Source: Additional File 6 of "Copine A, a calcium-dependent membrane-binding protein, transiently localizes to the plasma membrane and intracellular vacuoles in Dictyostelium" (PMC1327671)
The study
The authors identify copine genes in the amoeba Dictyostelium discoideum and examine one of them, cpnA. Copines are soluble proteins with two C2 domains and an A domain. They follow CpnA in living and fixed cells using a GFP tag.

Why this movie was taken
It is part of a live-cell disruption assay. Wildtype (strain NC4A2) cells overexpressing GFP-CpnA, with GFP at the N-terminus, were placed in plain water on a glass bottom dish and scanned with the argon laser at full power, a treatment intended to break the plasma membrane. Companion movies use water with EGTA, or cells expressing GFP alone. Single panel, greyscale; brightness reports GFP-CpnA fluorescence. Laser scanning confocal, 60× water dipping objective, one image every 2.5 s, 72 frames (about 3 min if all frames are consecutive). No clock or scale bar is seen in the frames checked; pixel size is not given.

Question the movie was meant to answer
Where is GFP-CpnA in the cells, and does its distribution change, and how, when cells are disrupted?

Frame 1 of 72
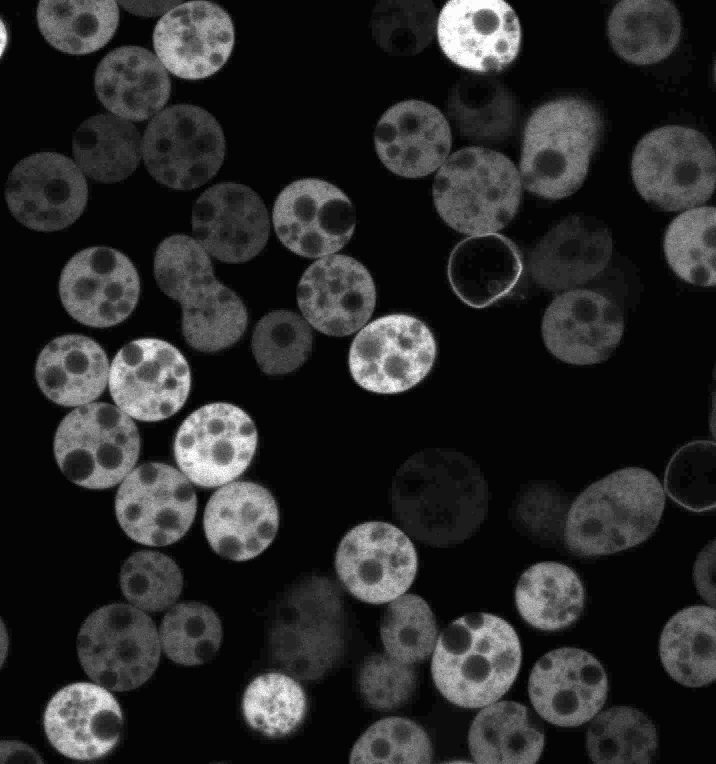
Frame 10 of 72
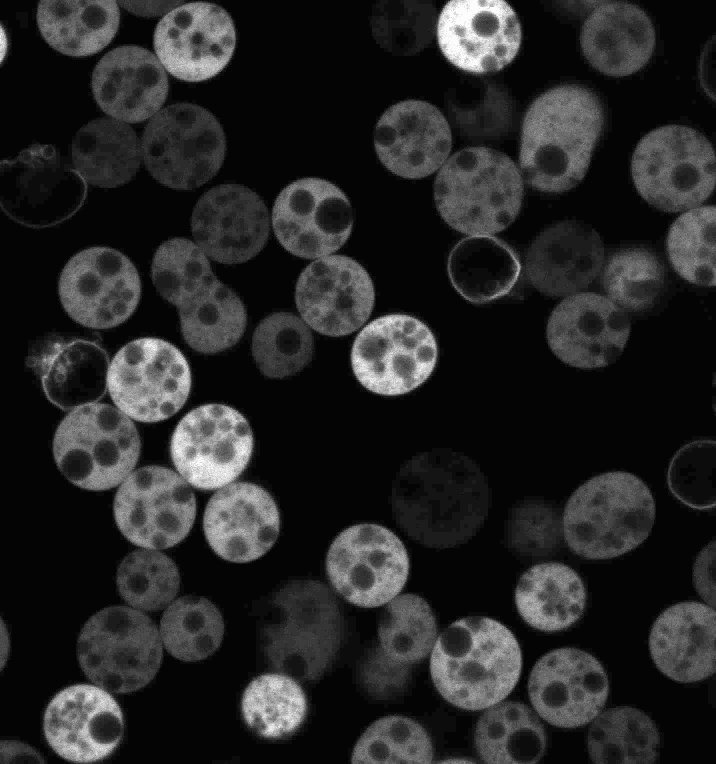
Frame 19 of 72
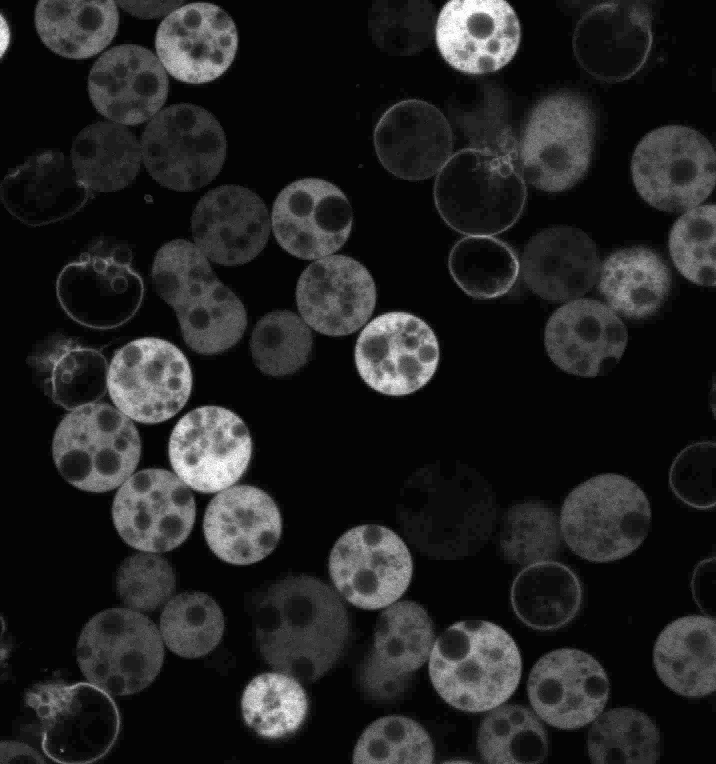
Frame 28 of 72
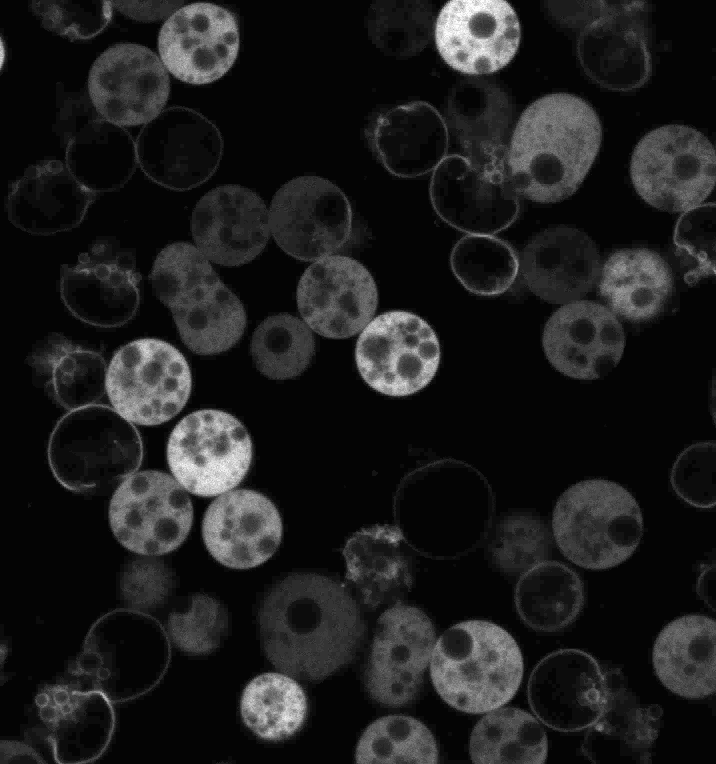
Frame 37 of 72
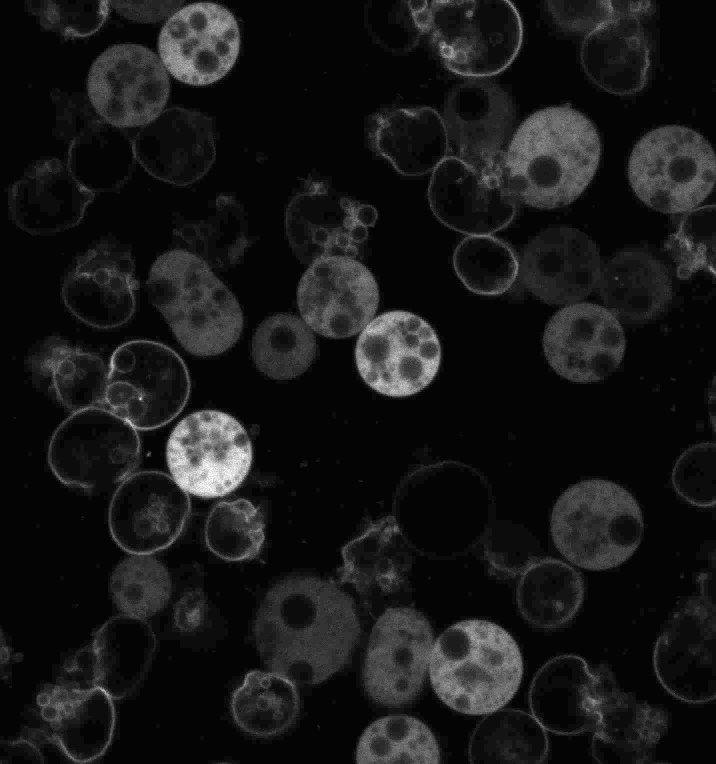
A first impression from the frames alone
Cells that start non-round round up, then rupture late or not at all. Seen: each of these cells becomes nearly circular before any CpnA rim appears. The oval right-hand cell is nearly round by about frame 19 and drains near 49. The pear-shaped cell is round by about 43 and drains at 65. The lower two-lobed cell drains at 63. The left two-lobed and large lower cells are intact at 72. The slightly oval bright cells drain at about 42 and 50, the latter last in its chain. Most round neighbours had burst by frame 46. Known: a non-spherical cell can take up water and round before its membrane is stretched. Inference: spare membrane may delay lysis, which would point to osmotic swelling as well as direct laser damage. This extends the earlier note on two rounding cells. Some round cells also last late, and shape is judged in one optical plane.

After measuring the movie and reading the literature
Cells still uneven in shape burst later
In one movie of laser-scanned amoebae in plain water, cells that were not yet round first became round and only then burst, outlasting most round neighbours; the delay was absent in the comparable movie with the calcium binder EGTA, and the cause is untested.

Two limits come first. The delay did not repeat in the one comparable movie, and the control that would separate osmotic swelling from laser damage, isotonic buffer under the same laser, does not exist here.

Within the main movie the first reader's observation is right. I outlined and followed 37 whole amoebae and scored rupture as sudden loss of cytosolic GFP-CpnA. The more elongated a cell at the start, the later it bursts (rho 0.65, p 1.6e-5). Six clearly non-round cells have a median of frame 64, two of them still intact at the end; the other 31 have a median of 29. The trend weakens but remains without those six (rho 0.49), and size, brightness and position do not explain it. Four of the 26 roundest cells also burst late, so shape is not the whole story.

All 34 ruptures came from cells with an axis ratio at or below 1.08, although cells spent 323 cell-frames above it, where about 11 ruptures were expected. That cut was chosen after looking; at 1.06, three ruptures fall above, against 14 expected. At equal laser exposure, six cells that had just become round outlived 19 that began round, by a median of 29.5 against 11 frames. Exposure time alone therefore does not set the moment of rupture.

The cause is not shown. Later arrival at the final stretched state is the simplest account, but healthier or better attached cells would look the same. At constant surface the two-lobed cells need 13-19% more volume to round, the oval ones only 0.3-3.3%, too little by itself for delays of 10-20 frames. One optical plane cannot show whether volume rose, and three late cells began partly out of focus.

In the EGTA movie mildly elongated cells gained no time (30 cells, rho -0.14), and six of 30 ruptures lay above 1.08, about as many as expected, though edge vacuoles disturb those outlines. Most cells there did become rounder (16 of 18). One teardrop cell lasted to at least frame 50. Loss of calcium-dependent wound repair could matter (abstract), but that is inference. The GFP-only movie had one non-round cell among 14.

The source paper says illuminated cells round, then burst, without timing cells; Figure 5 shows the left chain only, and its time labels do not fit the movie. Hypotonic CHO cells becoming almost spherical as reserves run out, then rupturing, are described. This is a new case of a known kind.

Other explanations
1. Laser or heat rounding without net swelling; non-round cells are healthier or better attached at the start. About 25%. For: the authors say light alone makes cells lose shape and adherence, round up and burst; the same-frame result fits it equally well. Against: area rises in round cells. Needs the missing isotonic control.

2. Chance or peculiarity of one field. About 15%. For: six strongly non-round cells and no delay in S7. Against: shuffle test, 37 cells, rho 0.49 with those six removed.

3. Size, focus or height in the dish. About 5%. For: pear, large blurred and lower two-lobed cells start partly out of focus; the large blurred cell's area grows 64%, part of which is refocusing. Against: initial and final area give rho 0.15 and 0.27 (p 0.39, 0.11), AR given final area r 0.63; the large round cell a burst at 19.

4. The two-lobed cells are dividing cells whose furrow regresses. Possible for 2 of 6 (each becomes one round body); no nuclear marker; does not explain the oval cells.

5. Outline artefact. Unlikely in S6 (AR repeatability 0.007; shapes clear by eye), but a real limit in S7.

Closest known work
Nearest opened: PMC7750460 (passages). CHO cells in hypotonic media and distilled water swell, form almost spherical 'cell-vesicles' described as the stage where hidden membrane reserves are exhausted, then rupture under tension. Same principle and order. Different: mammalian cells, no laser, and in what I read no test of starting shape against rupture time. Left as new: that association in single Dictyostelium cells, in one movie.

PMC1327671 (source, passages): rounding then bursting under light in general; no cell-by-cell timing.
PMC5012570 (passages): Dictyostelium in distilled water swell, then wildtype regain shape; circularity measured; tspC mutant fails. No lysis timing.
PMC7156592 (passages): Dictyostelium surface wrinkles and projections as membrane reservoirs; direct stretch 2-3% at most. No osmotic lysis.
PMC7262877 (passages): cpnA-null cells in water make large contractile vacuoles; no rounding or lysis timing in what I read.
PMC7226253 (abstract only): calcium influx is needed for laser-wound repair in Dictyostelium.
Established knowledge, not opened: red-cell osmotic fragility depends on surface-to-volume ratio, so spherocytes lyse early.

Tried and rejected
Threshold plus watershed merged touching cells; a free star-shaped outline failed on two-lobed and touching cells; robust ellipse tracking was used. r, j and nine edge cells were excluded in S6, eight cells in S7 including teardrop cell 18, lost by the tracker but seen by eye to at least frame 50. Brightness, initial area, final area and distance from centre gave no usable correlation. One-plane volume was rejected as proof. My first draft said rounding before rupture repeats in S7; the measured rule does not (6 of 30 above 1.08, about 5 expected), so that claim was withdrawn. Start ellipses of the obviously non-round S6 cells were placed by hand, so scoring was automated but not blind.

